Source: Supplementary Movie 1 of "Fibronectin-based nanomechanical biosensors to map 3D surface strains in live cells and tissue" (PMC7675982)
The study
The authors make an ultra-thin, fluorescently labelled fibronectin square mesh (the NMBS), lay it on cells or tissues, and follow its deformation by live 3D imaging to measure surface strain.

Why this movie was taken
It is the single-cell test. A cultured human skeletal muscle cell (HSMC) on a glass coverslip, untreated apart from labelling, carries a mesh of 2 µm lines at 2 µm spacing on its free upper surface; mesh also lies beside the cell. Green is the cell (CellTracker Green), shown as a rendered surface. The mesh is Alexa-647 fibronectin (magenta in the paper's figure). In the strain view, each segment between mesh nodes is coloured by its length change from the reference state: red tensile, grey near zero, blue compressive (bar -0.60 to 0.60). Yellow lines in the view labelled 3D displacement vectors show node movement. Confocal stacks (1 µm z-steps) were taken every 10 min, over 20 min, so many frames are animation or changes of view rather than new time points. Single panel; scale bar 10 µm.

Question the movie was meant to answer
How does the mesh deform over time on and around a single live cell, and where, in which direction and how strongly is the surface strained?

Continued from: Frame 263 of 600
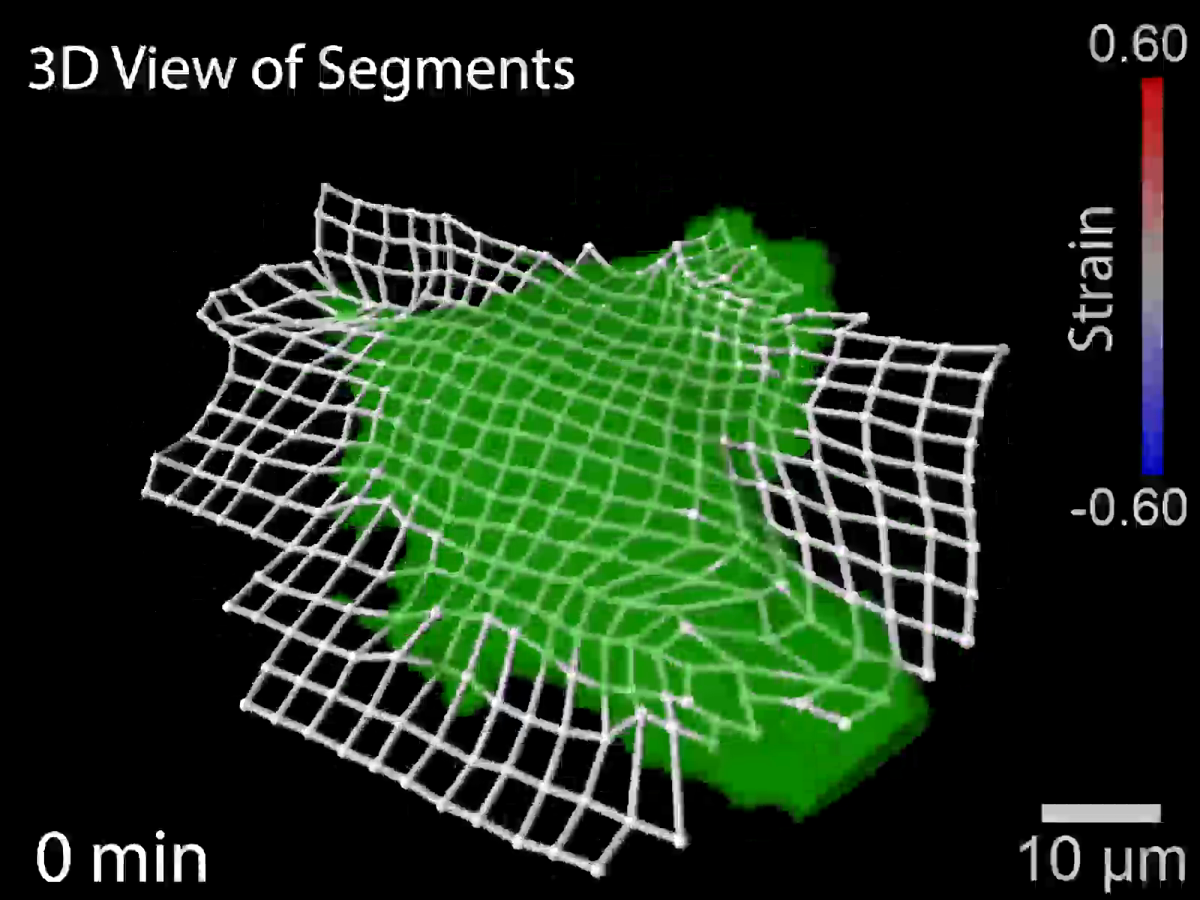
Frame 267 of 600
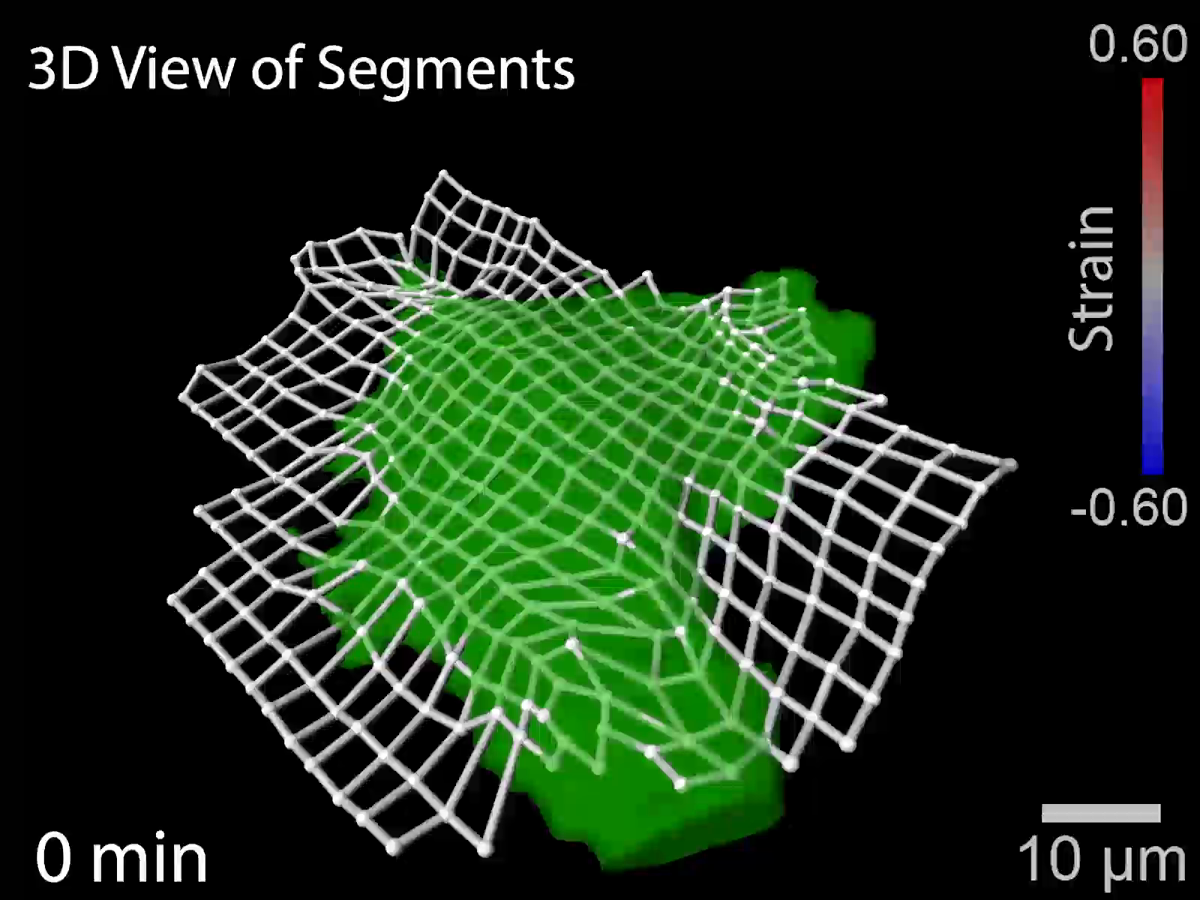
The cell and its fibronectin still do not change: the clock stays at 0 min, the segments remain neutral, and cell and matrix turn together, so nothing here reports contraction or strain.

Looking more nearly along the broad arm, the long, irregular fibronectin pores persist there while the central grid stays regular, which strengthens the case that the arm's matrix is distorted. The outer pores on the glass beside the shoulder look slanted again, so my last reading of them as nearly rectangular was just as dependent on viewpoint. In the recess between shoulder and arm, that outer sheet's inner border has a ragged upper corner, while lower down it meets the arm's grid. If this reflects real breaks in the fibronectin, cortical pulling would probably reach the outer sheet unevenly, mainly where the lattice remains joined.

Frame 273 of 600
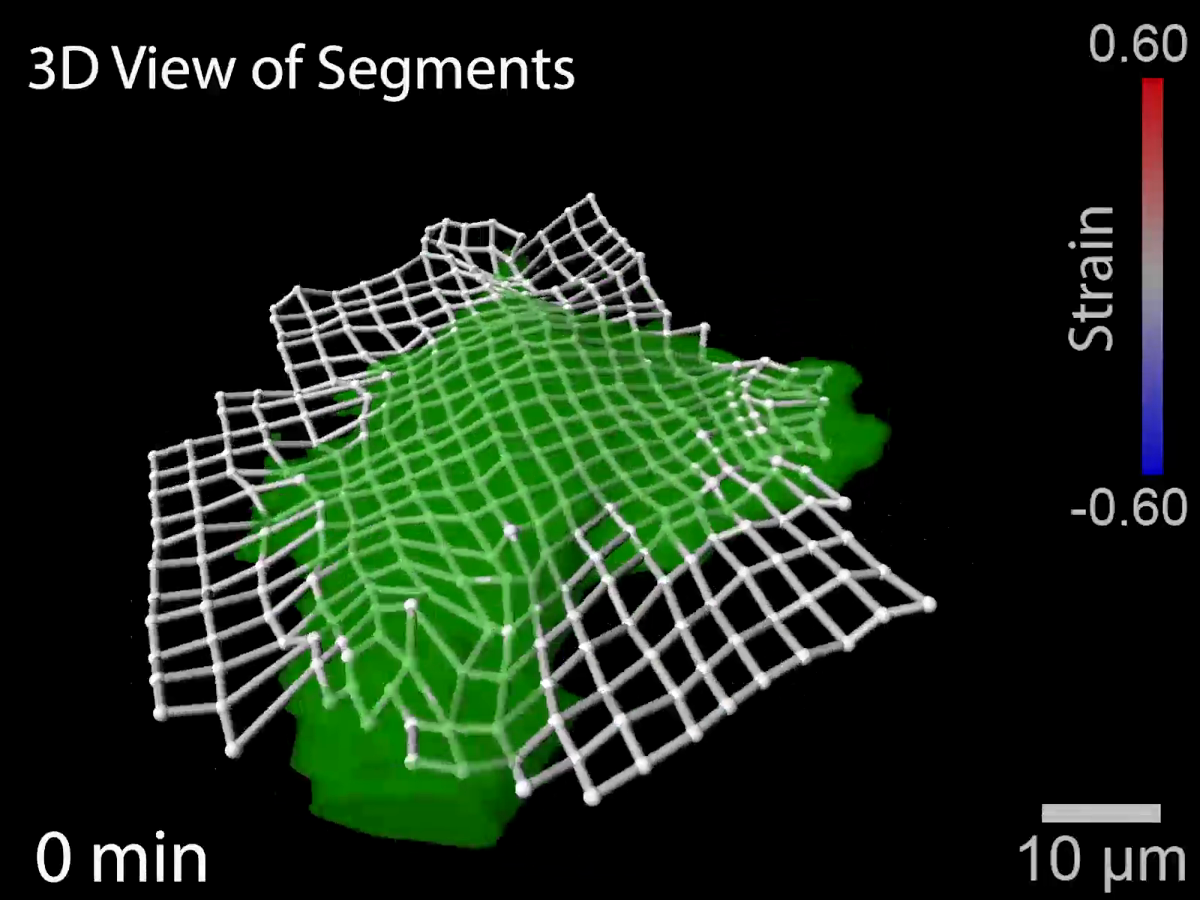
The cell and its fibronectin do not change: the clock stays at 0 min, the segments stay neutral, and both turn together, so no contraction or strain can be read yet.

The lower, more oblique view shows the cell's relief better. The central body stands as a mound above the sheets on the glass, probably where the nucleus thickens it, and its grid follows that rise smoothly, as draped matrix would. Over the broad arm, the fibronectin instead has large openings and free-ending strands, which curvature alone would not produce; tearing or incomplete tracing is likelier. The arm's edge also shows through the outer sheet's openings, so the apparent meeting of the two grids I described could partly be overlap in projection. If few strands really join them, the cortex would pass little force outward there.

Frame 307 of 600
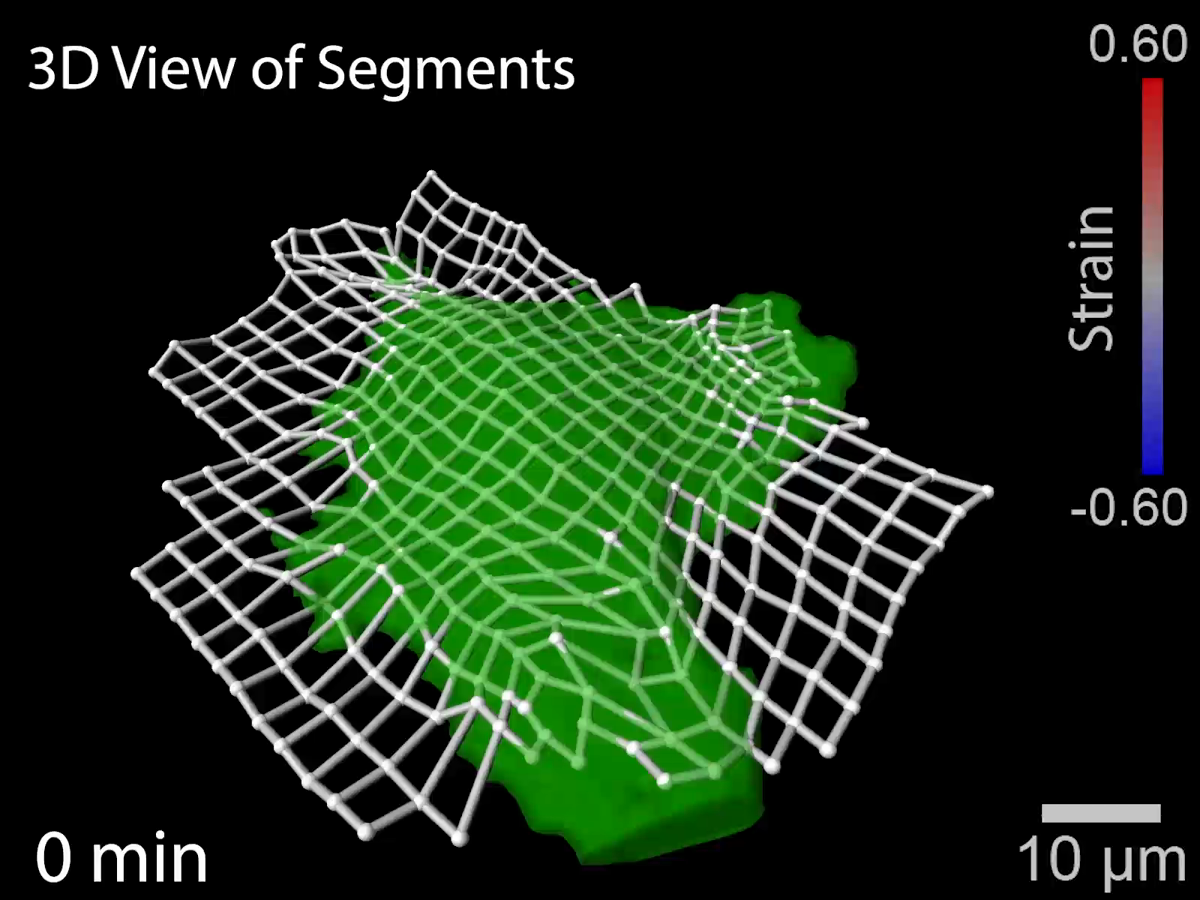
The cell and its fibronectin do not change: the clock stays at 0 min, the segments stay neutral, and cell and matrix tilt and turn together, so nothing here reports contraction or strain.

The range of views refines where the cell could pull on matrix beyond its edge. Along the shoulder toward the upper lobe, several fibronectin lines appear to run down from the cell's surface into the outer sheet from every angle, so real continuity is likely there. Beside the broad arm, the two grids run next to each other with few clear cross-links, which supports my suspicion that part of their apparent meeting was overlap. If so, cortical actomyosin, acting through integrins, would probably tow the outer sheet mainly from the shoulder. On the opposite flank, long segments span the margin beside free-ending strands, so any link to the glass there is probably patchy.

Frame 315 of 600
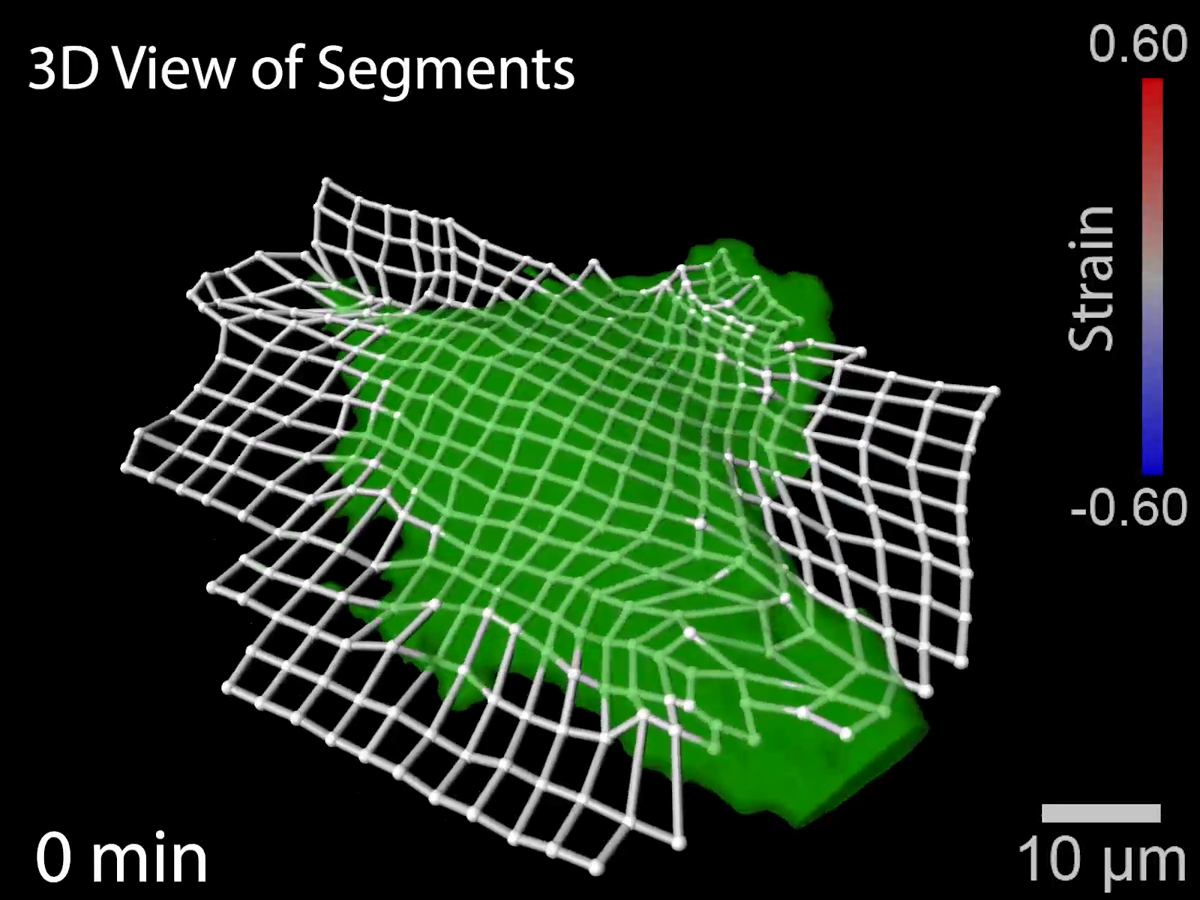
The cell and its fibronectin do not change: the clock stays at 0 min, the segments remain neutral, and cell and matrix turn together, so this interval adds no evidence of contraction.

The turn brings the flank opposite the shoulder into clearer view. Several fibronectin strands there rise from the glass onto the cell's margin and appear to meet the body's grid, while others end freely over the edge, so coupling is still best read as patchy. If some of these joins are real, the cortex could tow matrix from this side as well as from the shoulder. Beside the broad arm, few cross-links appear even from this angle, in keeping with weak coupling there. The traced matrix on the glass is also notched into partly separate flaps; if those notches are real breaks, and not just limits of tracing, pull on one flap would be poorly shared with the next.

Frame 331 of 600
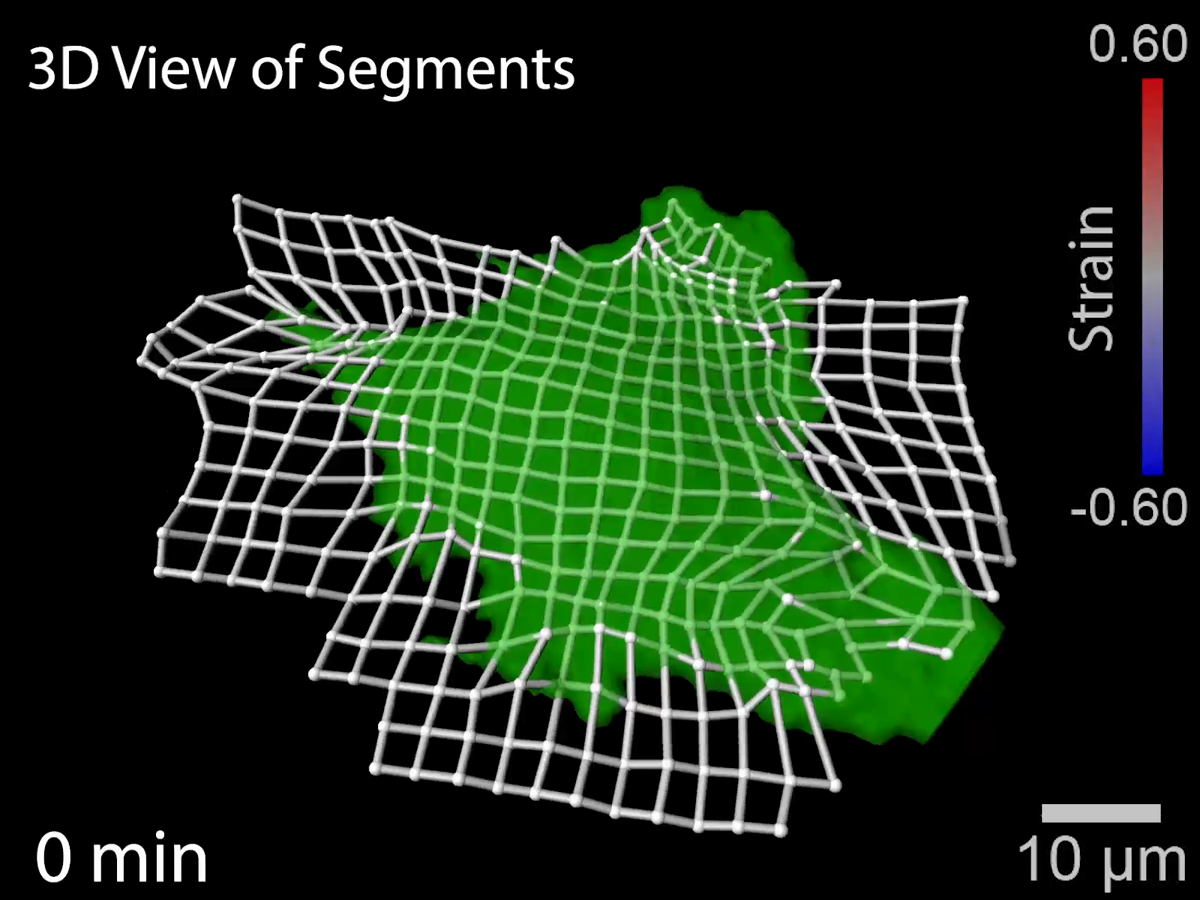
The cell and its fibronectin do not change: the clock stays at 0 min, the segments stay neutral, and cell and matrix turn together, so there is still no contraction or strain to read.

The turn adds a little about the two arms. The broad arm's end shows as a flat, sheer face before swinging edge-on, as expected where the imaged volume cuts through cytoplasm. Its true tip and the adhesions holding it therefore probably lie out of view, so its staying extended over 20 min cannot be traced to anchorage seen here. Around the narrow arm, fibronectin lines from both flanks still gather into a tight bundle and continue past the cell onto the glass. If they are bound there through integrins, the later retraction should disturb this bundle first, with segment lengths changing relative to an already gathered state.

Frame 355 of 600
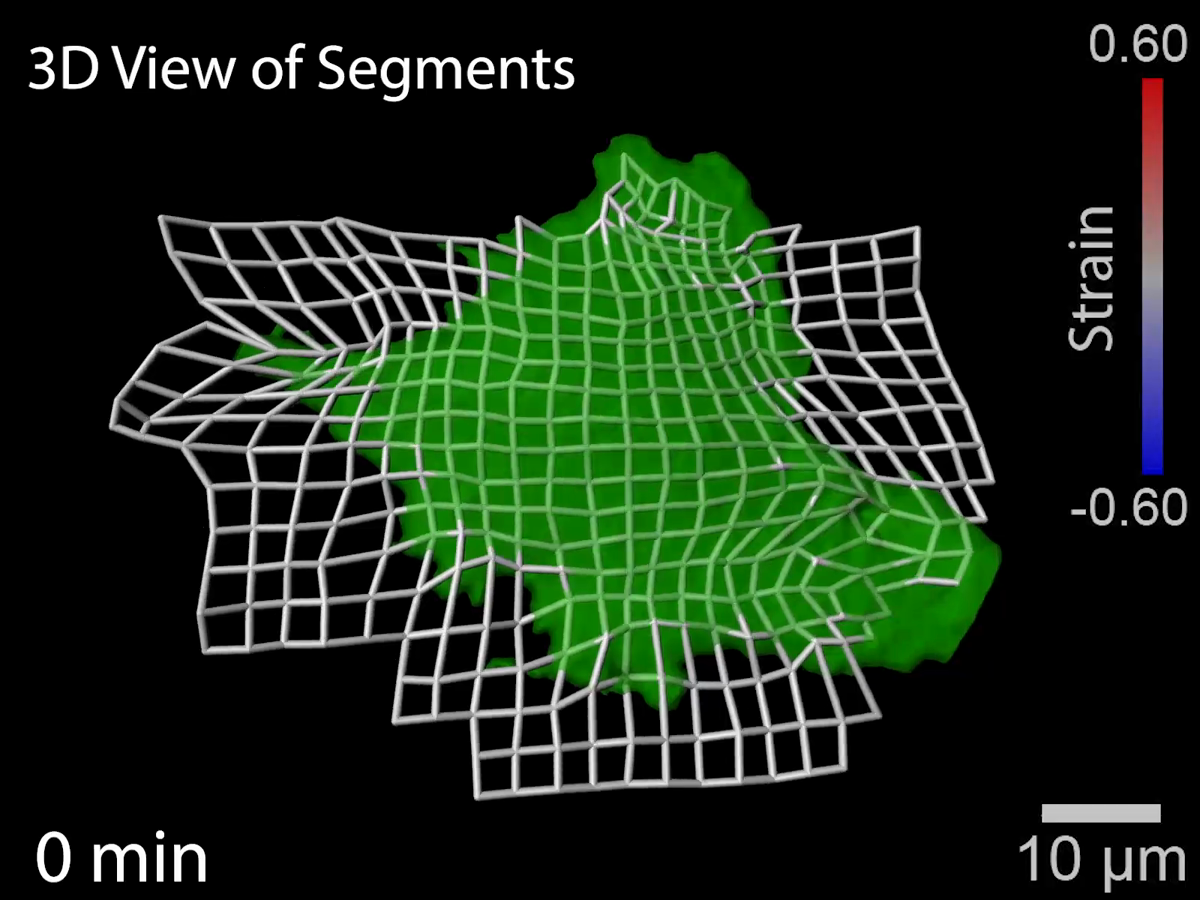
The cell and its fibronectin do not change: the clock stays at 0 min and the segments stay neutral while the view swings back toward overhead and the node markers are removed. No contraction or strain can be read from this interval.

The steeper view helps with the flank opposite the shoulder. Several fibronectin segments bridging from the cell's margin to the glass still look clearly longer than those on open glass, perhaps half again as long. A steep drop down the cell's side would look shorter from above, so height alone is unlikely to explain this. Actomyosin may have stretched these bridges through integrins as the cell drew its margin inward, but tracing across torn matrix or stretching during transfer would look the same. If 0 min is the reference, a bridge that was already stretched and later slackened would register as compressive, even while still longer than its original spacing.

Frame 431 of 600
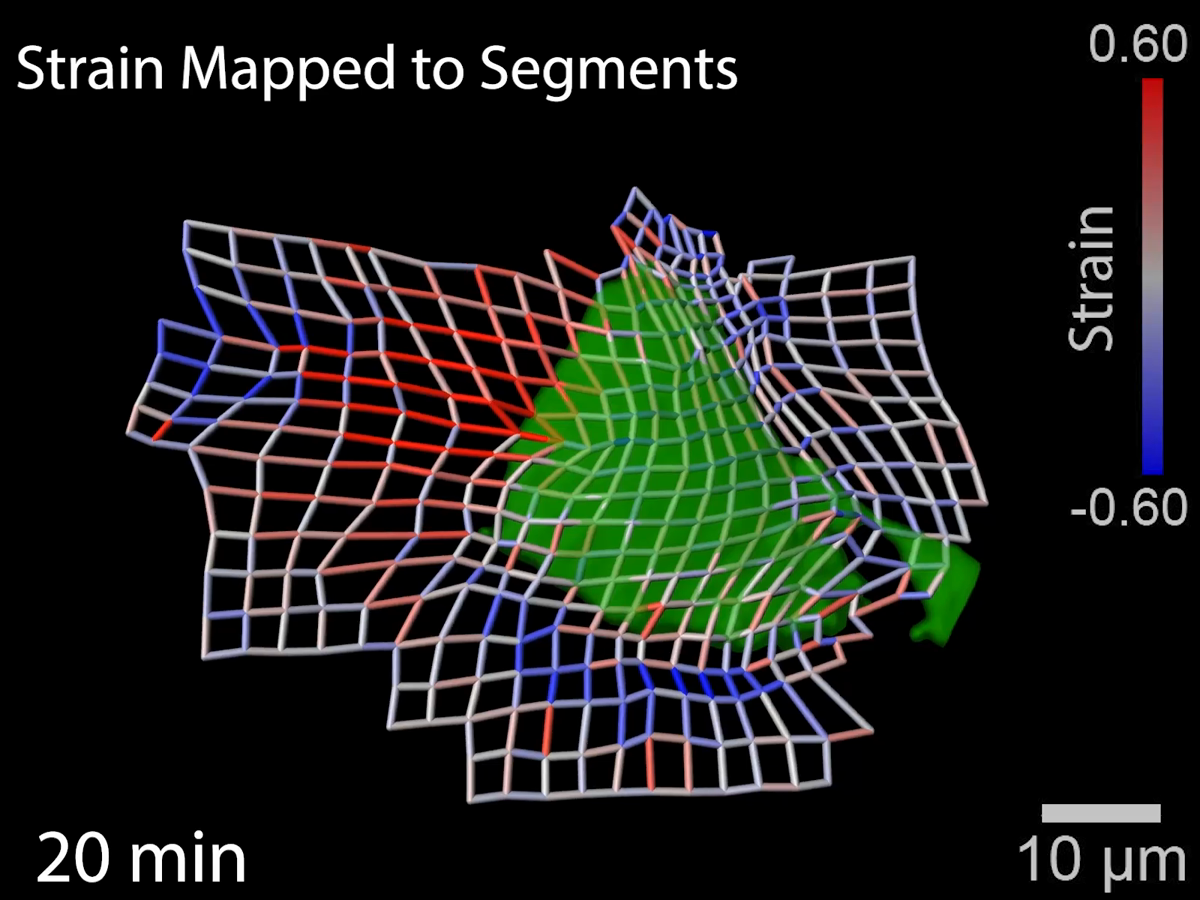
The cell contracts in two phases, and the strain map now gives its sign. By 10 min the narrow arm has already withdrawn about 20 µm and CellTracker's projected area has fallen by about a quarter. The earlier mesh view labelled 20 min shows this same outline and lattice, so it probably belongs to 10 min and the arm withdrew at 2 µm/min or faster. Fibronectin lines along its axis are already strongly tensile, many near the +0.60 limit, while most cross-lines there stay near neutral or compressive. Actomyosin probably hauled integrin-bound matrix inward against its hold on the glass. Beyond the former tip, lines that began drawn out have shortened and read compressive, as expected if letting go released earlier stretch.

Between 10 and 20 min contraction spreads and the area drops to under half its starting value, with no margin visibly advancing. CellTracker leaves the upper lobe and lower margin, where fibronectin turns more compressive, probably by gathering or slackening. The broad arm, still full at 10 min, thins to a neck with its end still in place, probably held by adhesions. Strain over the central body looks modest, though CellTracker tints the segments there. Very thin cytoplasm could persist in the vacated areas.

